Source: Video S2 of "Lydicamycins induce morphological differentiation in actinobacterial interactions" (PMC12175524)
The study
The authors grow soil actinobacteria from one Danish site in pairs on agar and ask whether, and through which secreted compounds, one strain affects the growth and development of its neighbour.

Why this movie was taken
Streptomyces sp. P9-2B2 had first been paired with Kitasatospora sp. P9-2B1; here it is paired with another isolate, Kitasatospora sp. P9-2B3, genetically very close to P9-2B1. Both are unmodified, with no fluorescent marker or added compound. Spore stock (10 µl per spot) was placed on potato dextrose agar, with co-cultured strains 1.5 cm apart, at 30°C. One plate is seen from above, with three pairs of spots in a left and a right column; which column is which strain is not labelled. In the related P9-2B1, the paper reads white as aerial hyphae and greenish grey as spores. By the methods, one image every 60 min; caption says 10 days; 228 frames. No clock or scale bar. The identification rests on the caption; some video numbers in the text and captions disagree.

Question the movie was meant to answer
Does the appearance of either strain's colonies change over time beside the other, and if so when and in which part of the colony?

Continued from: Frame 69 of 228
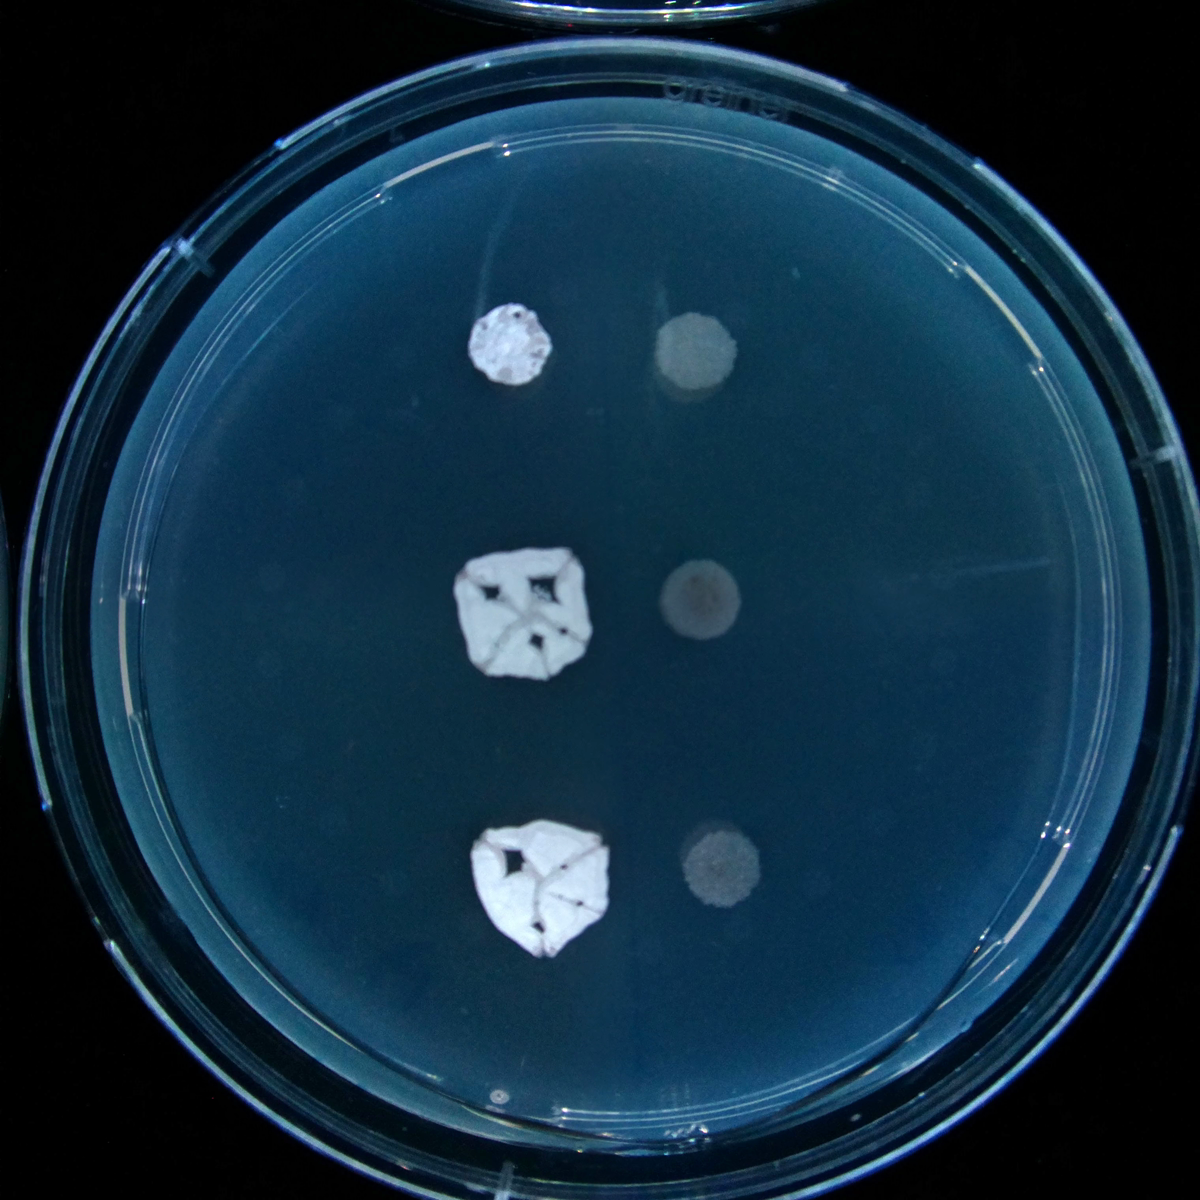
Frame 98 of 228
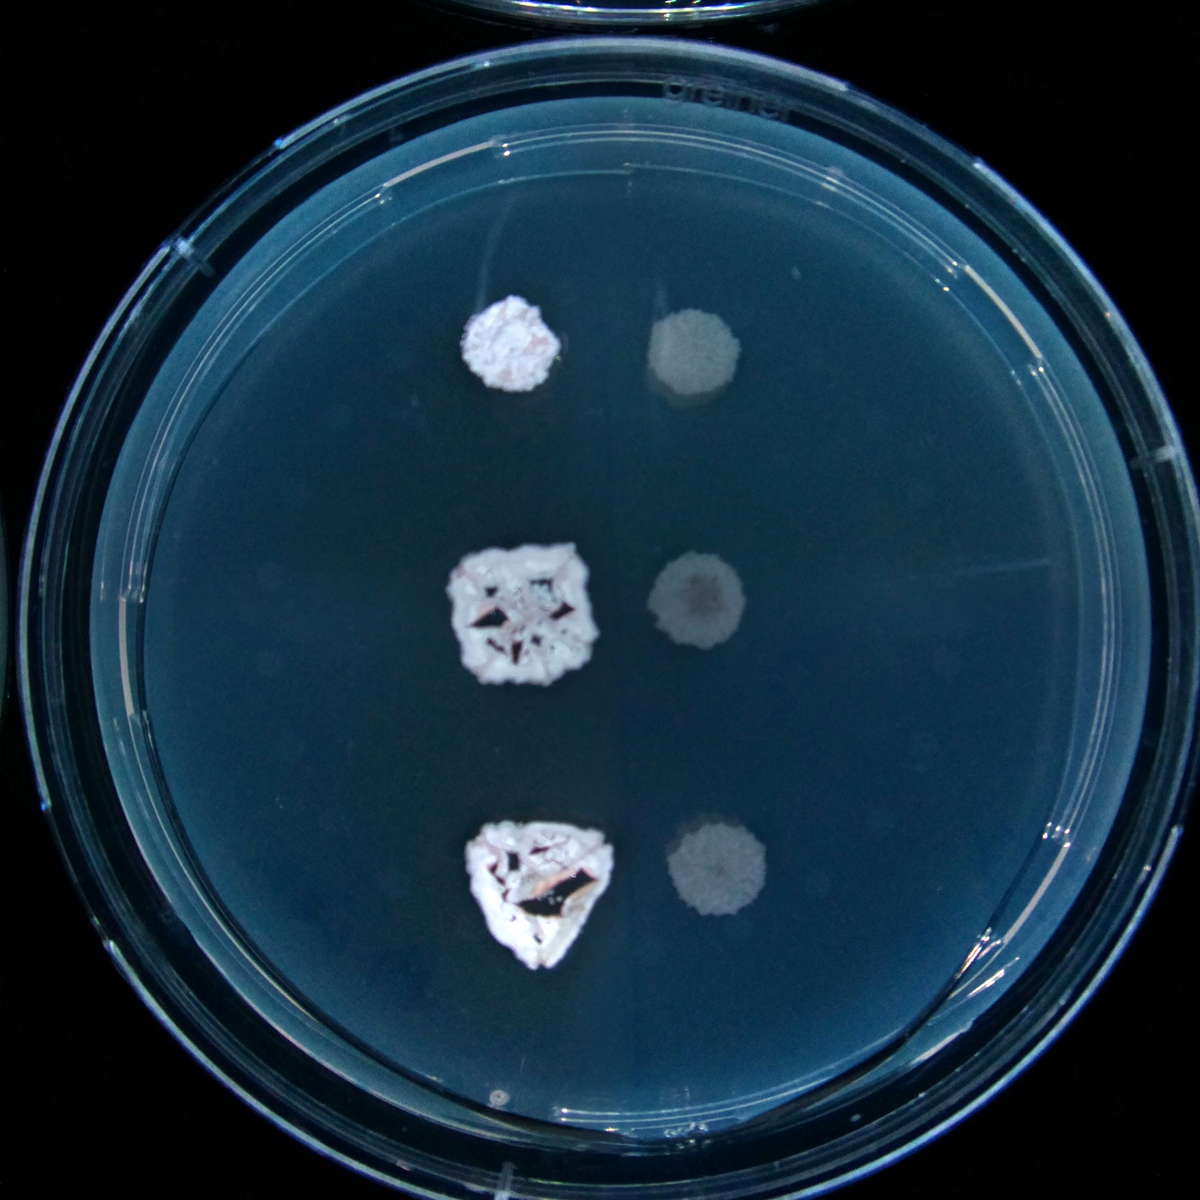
The right-column strain now spreads faster, gaining roughly 0.4 to 0.9 mm of radius in about 29 h against 0.3 to 0.6 mm for its partner, so it is not being held at its earlier size. Its lower two colonies advance about 1.1 to 1.4 mm on the neighbour-facing side but only 0.4 to 0.5 mm on the far side, the first clear asymmetry, and the near edge swells into lobes. The brownish inoculum at the middle colony's centre stays in place, so the edge is growing rather than the colony or agar sliding. In the companion movie P9-2B1, placed on the opposite side of P9-2B2, also bulges toward it. A shared nutrient pool or pure inhibition would predict the opposite, so something from the neighbour probably favours growth on that side. The strain remains grey, with scalloped margins and no aerial whitening.

The left-column strain slows, but its mats resume tearing. The bottom one splits near frame 78 to 79 and gapes by 83; the middle one opens new gaps between frames 88 and 93. Folded flaps expose pinkish-tan tissue, probably pigmented substrate mycelium beneath the aerial hyphae. Pale growth fills much of the middle colony's old gap, supporting regrowth. No greenish-grey spore layer appears.

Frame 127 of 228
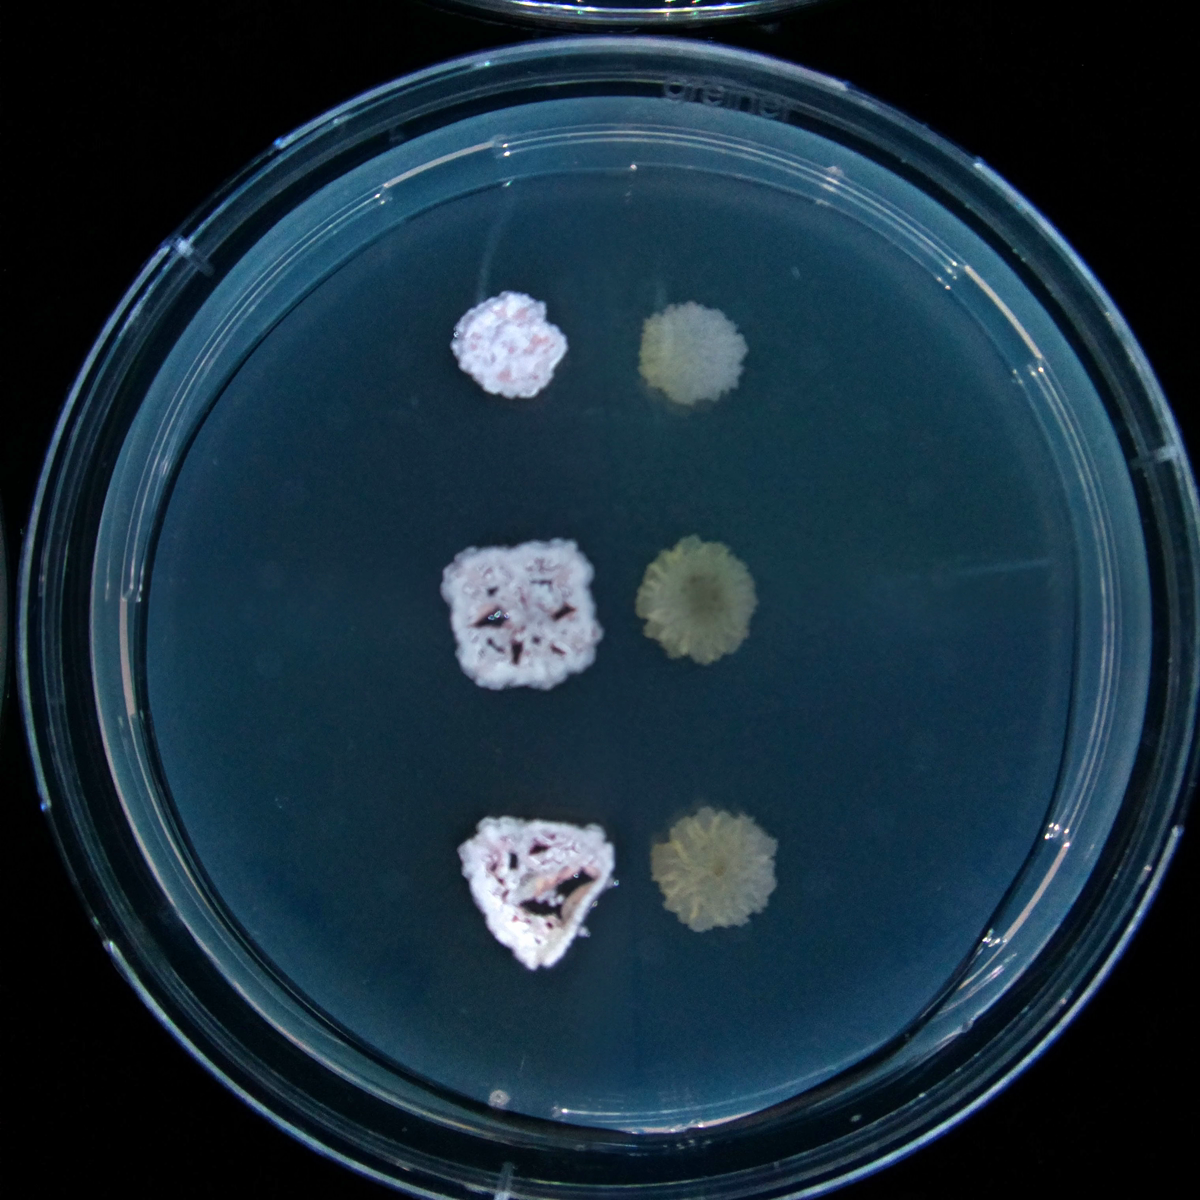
The right-column strain now responds directionally to its partner, turning yellowish from the neighbour-facing edge inward. In the middle colony this begins by about frame 103 and covers the colony by about 127; the bottom colony follows closely, while the top starts only around 120 and remains about half-converted. Age-driven maturation should start in the older centre. In the companion movie P9-2B1, on the other side of P9-2B2, yellows in the mirrored direction, so the partner rather than the plate sets it. Crossing 8 to 10 mm in about 20 h greatly outpaces hyphal extension, so existing mycelium changes state, probably as a small molecule arrives or is drawn away. The top colony's later response fits its smaller partner, still nearly 6 mm off when yellowing starts, against about 4 mm in the lower pairs.

The yellow is probably a secondary metabolite in vegetative mycelium: no white aerial phase precedes it. Margins gain about 1 mm on both sides, arguing against simple starvation, but a neighbour that monopolises iron can trigger pigmented antibiotic in Streptomyces coelicolor without contact (PMC7174319). Beside a lydicamycin-deficient P9-2B2, P9-2B1 also yellows, but all over within a short time, so there the pigment itself does not require the partner's lydicamycin. Ridges and lobes deepen as it spreads.

The left-column strain grows slowly, showing more pinkish patches and a droplet in one tear, possibly exudate.

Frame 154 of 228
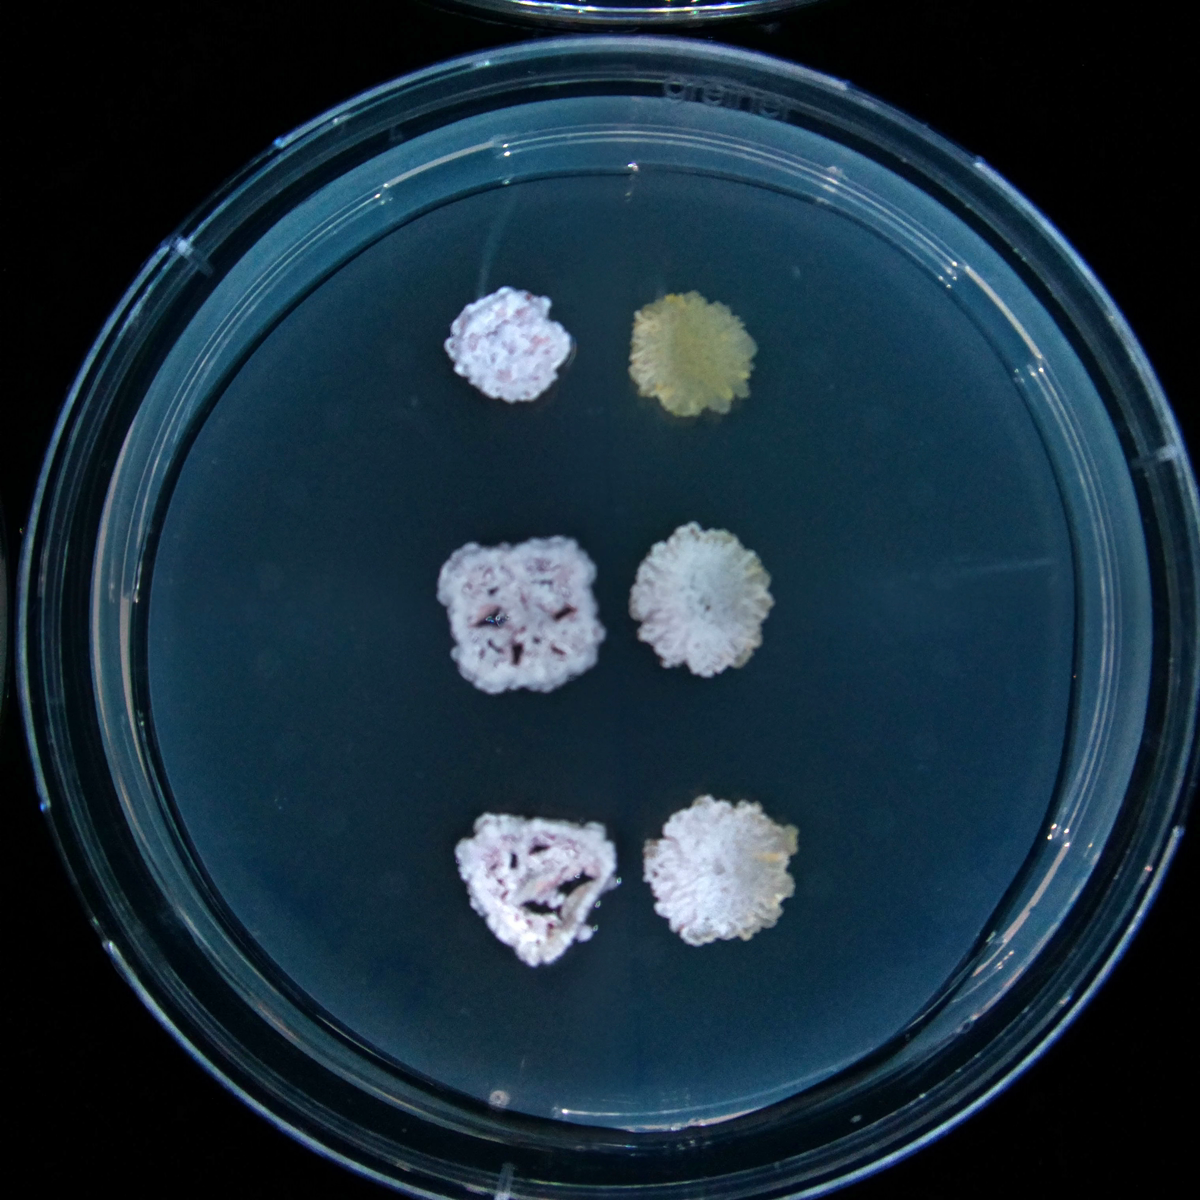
The right-column strain moves into aerial development, starting nearer its partner. In the middle colony, white growth appears over the centre and neighbour-facing half by about frame 136 and reaches most of the far side by 154; the bottom colony follows from about 141, with yellow persisting at its far edge. White after yellow supports reading the pigment as vegetative, probably a secondary metabolite made shortly before aerial hyphae rise. The top colony has finished yellowing, deepens towards orange nearest its partner, and by about frames 151 to 154 shows the first white on its near lobes.

The same order and direction in both steps suggest a partner-made gradient. In the companion movie with a lydicamycin-deficient P9-2B2, P9-2B1 stays yellow and raises only scattered white or grey tufts. That makes lydicamycin a candidate cue for the aerial step, although the mutant also develops differently. Local nutrient depletion remains plausible: in the two whitened colonies the far margin now gains over 1 mm, against 0.5 to 0.8 mm facing the neighbour, reversing the earlier asymmetry. Earlier differentiation or inhibition could also slow that edge.

The left-column strain extends little, and its middle colony looks slightly greyer, too subtly to call spores. P9-2B2 whitened on its own two to three days earlier, so only the right-column whitening follows the partner's direction.

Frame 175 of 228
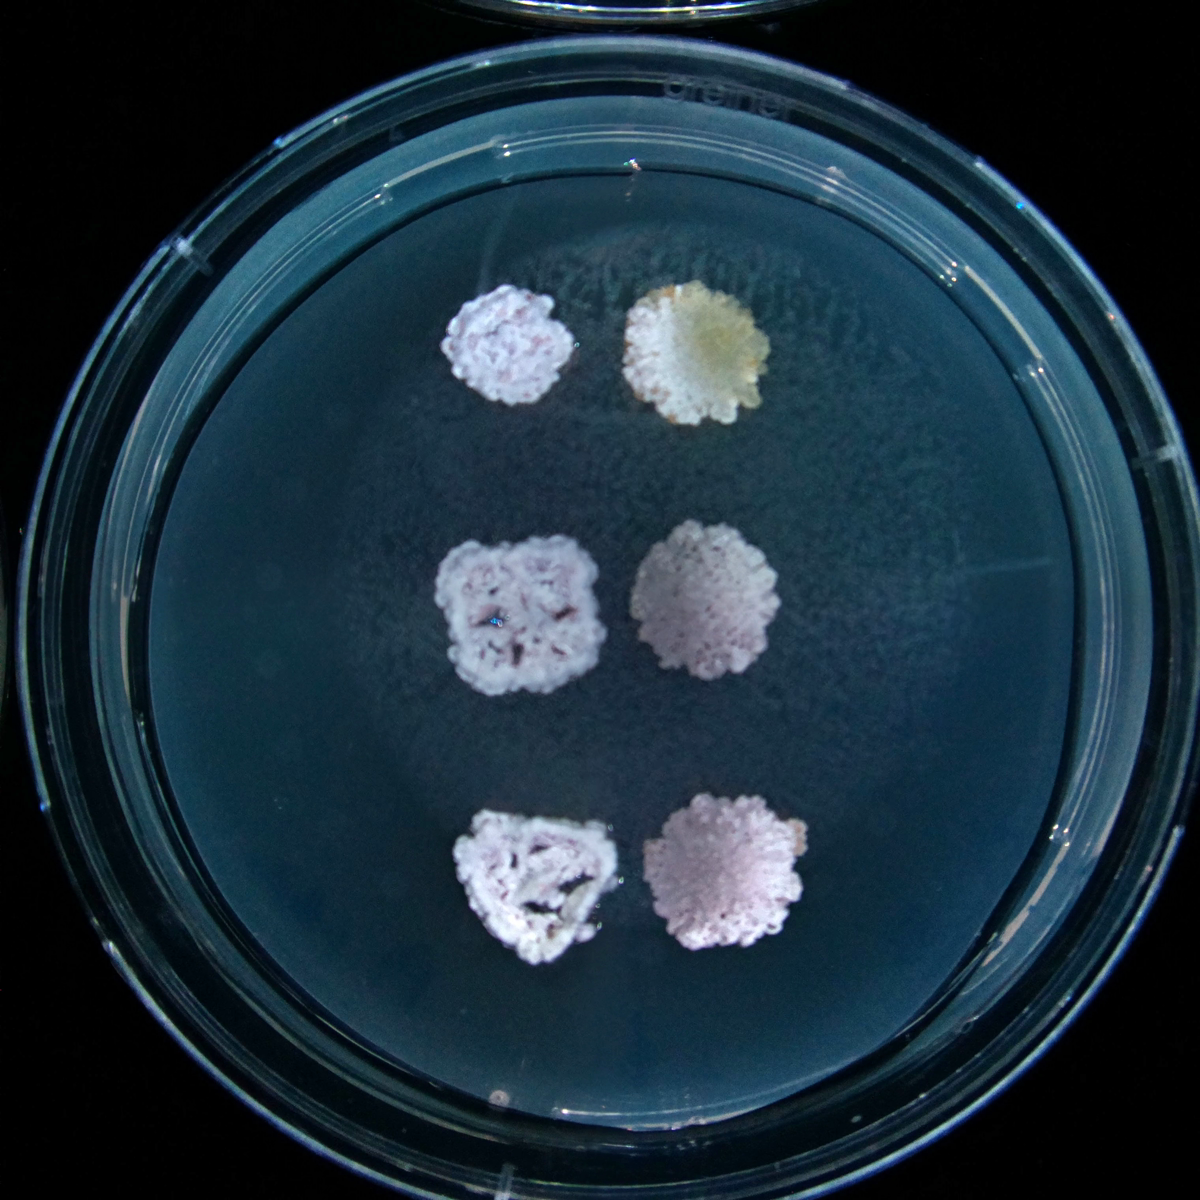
The right-column strain continues its staged development from the partner's side. In the middle and bottom colonies, the white aerial layer begins turning pinkish grey on the neighbour-facing half around frames 157 to 161 and has largely changed by 175. This probably reflects aerial hyphae dividing into pigmented spores, though pigment showing through or collapsing hyphae could look similar. Small dark specks in the middle colony could be droplets or pits. A brownish patch remains at the bottom colony's far edge.

The top colony's white growth spreads inward from its neighbour-facing lobes, covering about half the colony by 175. It trails the middle colony by about 25 h near the edge and over 30 h deeper in, against about 20 h in yellowing. The partner's effect, or local nutrients, therefore seems to influence how fast the sequence spreads as well as when it starts.

Near margins have stopped in the lower two while far margins gain 0.5 to 0.8 mm, fitting earlier differentiation or local depletion. The left-column strain changes little. P9-2B1 passes through a similar pinkish grey beside P9-2B2 in the companion movie, so the tone fits Kitasatospora.

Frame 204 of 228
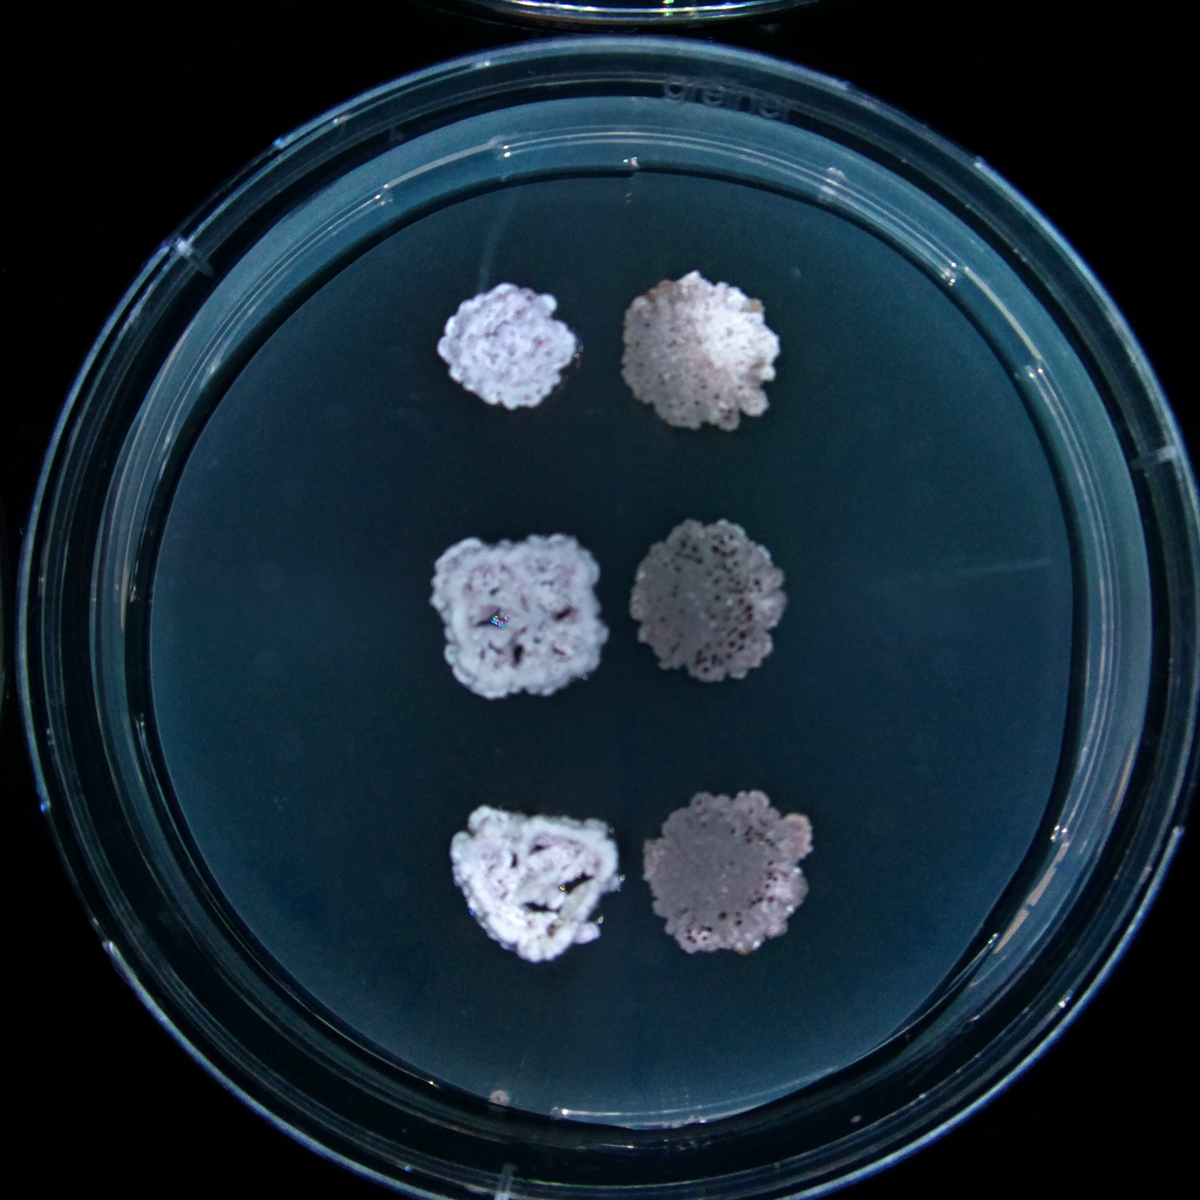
The right-column strain probably matures its spores, again from the partner's side. In the middle and bottom colonies, the pinkish grey deepens to a darker, more neutral grey that spreads from the neighbour-facing half toward the far side. The left colonies stay bright, so this is not dimmer lighting. Pigmented spores fit best, though ageing hyphae could also darken. Dark reddish-brown specks multiply and enlarge, especially on the middle colony's far side; they may be pigmented exudate droplets or pits in the aerial layer.

The top colony nearly finishes whitening by about frames 194 to 199, while its near edge already turns pinkish grey from about 179 to 183; by 204 the grey reaches about the centre. White and grey thus cross the same colony as two following fronts. The greying runs roughly 30 h behind the middle colony, keeping the lag that built up during whitening.

Far margins gain 0.4 to 0.8 mm, while near ones barely move. The left-column strain, P9-2B2, stays white without a directional response, as it does when grown alone.

